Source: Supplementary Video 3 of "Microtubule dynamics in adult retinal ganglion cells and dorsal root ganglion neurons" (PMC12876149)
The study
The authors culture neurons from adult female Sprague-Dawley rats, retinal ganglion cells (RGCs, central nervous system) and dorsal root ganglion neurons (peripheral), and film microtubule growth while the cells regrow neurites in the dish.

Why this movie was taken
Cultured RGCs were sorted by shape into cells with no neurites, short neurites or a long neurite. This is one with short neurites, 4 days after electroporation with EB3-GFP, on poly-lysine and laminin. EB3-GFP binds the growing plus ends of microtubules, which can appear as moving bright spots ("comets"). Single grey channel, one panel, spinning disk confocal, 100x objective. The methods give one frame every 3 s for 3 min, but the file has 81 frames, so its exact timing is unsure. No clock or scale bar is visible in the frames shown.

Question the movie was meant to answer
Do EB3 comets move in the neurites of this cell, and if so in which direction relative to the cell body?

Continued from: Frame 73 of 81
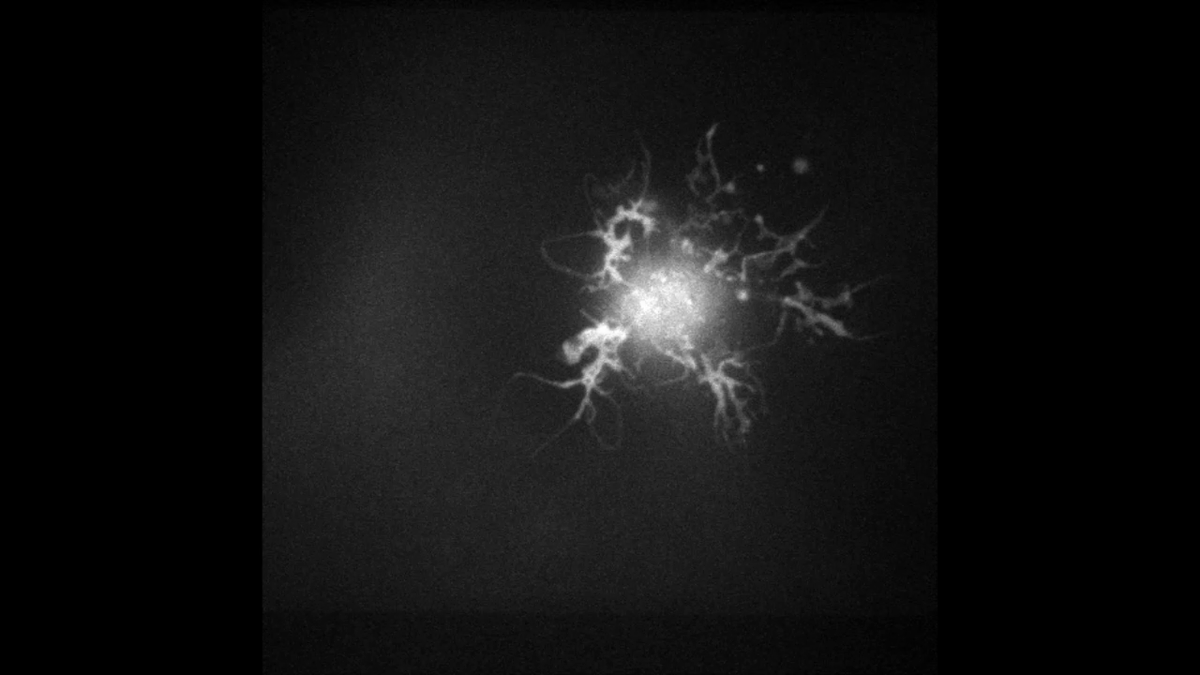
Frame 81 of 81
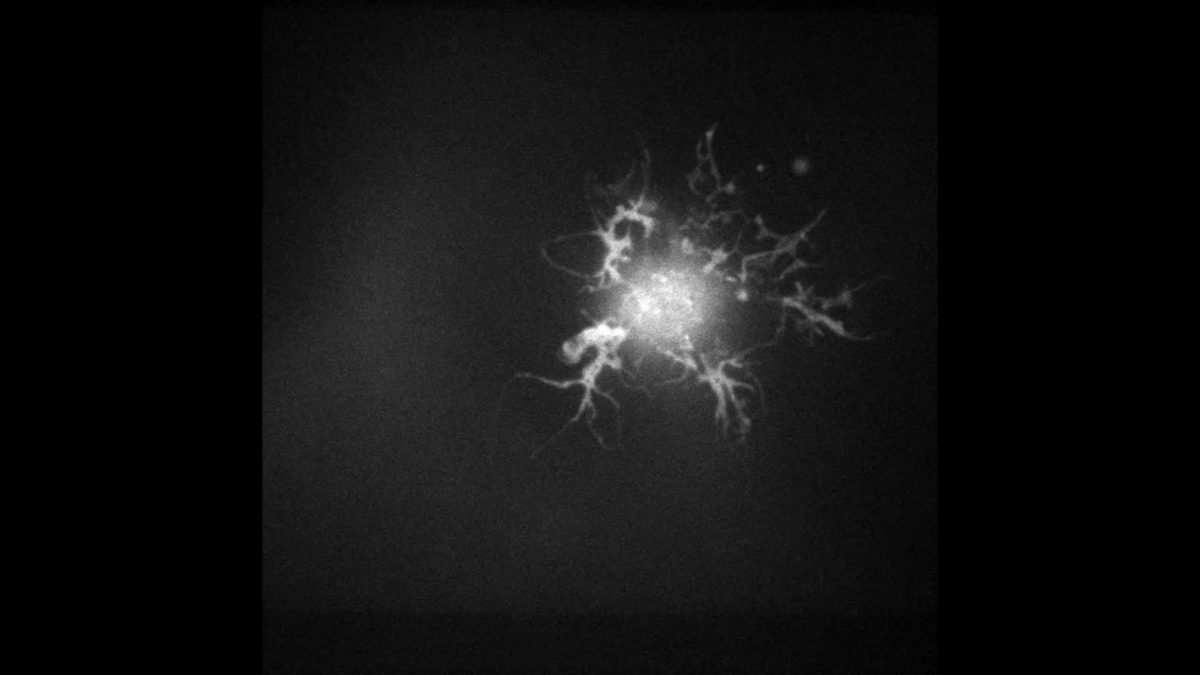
The neuron ends the recording much as it began: short neurites, no dominant process and no net extension of a trunk. One local change is that the branch bearing the long arc becomes brighter along the inner part of the arc, probably because cytoplasm fills it outward from the neurite or because it settles into focus; its far end does not visibly advance. The thread between the lower tuft and its neighbour stays traceable, and the small gap under the broad lobe is still open. One tip in the lower tuft gathers into a compact bead again, fitting repeated local shifts of cytoplasm, or of focus, rather than progressive retraction.

Along the straight process under the lobe, the last swelling has stopped at the base. Over the movie, directed EB3-GFP movement was confined mainly to thin processes and went toward the soma, most likely with retrograde flow. EB3 points in the soma and at the tuft's base brighten and dim without a followable run, so comet traffic in the trunks is not demonstrated. Brief or weak comets hidden by unbound EB3-GFP remain possible, and the microtubules themselves are unlabelled.

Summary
An adult RGC regrowing in culture needs microtubules to support its neurites and carry transport, while actin usually drives its thinnest protrusions. EB3-GFP should mark growing plus ends as moving comets, but here it mostly fills the soma and thick neurites, probably as unbound protein.

The cell starts and ends with short, branched neurites and no dominant process (frames 1 and 81). Its trunks hold their layout, and its fine strands flex but persist: the long arc, the hanging loop and the thread between two neurites are present throughout. The clearest movement is inward. On the straight process under the broad lobe, successive EB3-GFP swellings travel from near the tip toward the soma (about frames 22–46, 31–48 and 49–77) while the tip stays fixed. Each covers roughly a third to a half of a soma diameter, and the last slows to about half its speed near the base. Similar inward movement is detectable in nine of twelve fine strands examined. At the stated 3 s interval, 81 frames would span about 4 min, but the timing is unconfirmed.

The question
EB3-GFP features do move in this cell's fine processes, and they move toward the soma. Whether they are comets is not settled. A fixed tip, repeated swellings, slowing at the base and the same direction in many filopodium-like strands fit actin retrograde flow, which is known in growth cone filopodia (PMC9068697), better than microtubules growing inward. In the thick trunks, kymographs of every frame show no sustained comet run in either direction. One spot on the far side of the soma creeps outward by about a twentieth of a soma diameter (frames 2–10) and stops.

The same kymographs show clear comets in two other movies of the study: outward-moving spots in a neuron with a long neurite (Video 1) and runs along long neurites (Video 4). Sustained bright comets would therefore probably have been seen here. Short, weak ones hidden by unbound EB3-GFP in these irregular trunks could still be missed.

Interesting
First, the inward swellings may report a treadmilling filopodium: assembly at the tip balanced by flow, with no protrusion (PMC6225807 describes this state). The movement is well supported, its cause is not. Imaging actin with EB3, and adding blebbistatin or a low dose of nocodazole, would separate flow from microtubule growth.

Second, one lower-tuft tip repeatedly rounds into a compact bead (for example frames 55–61 and 81) and loosens between (frames 69–79). Actomyosin contraction, or cytoplasm moving in and out, could cause this. The shape change is moderately certain, its cause is not. Image actin and a volume marker in z-stacks, with and without blebbistatin.

Third, the closed loop beside the neurite above the lobe remains throughout. It could be attached at both ends, or contain a bent microtubule bundle. Its persistence is certain, its structure a guess. Tubulin and actin staining, plus local laser cutting, would distinguish these.

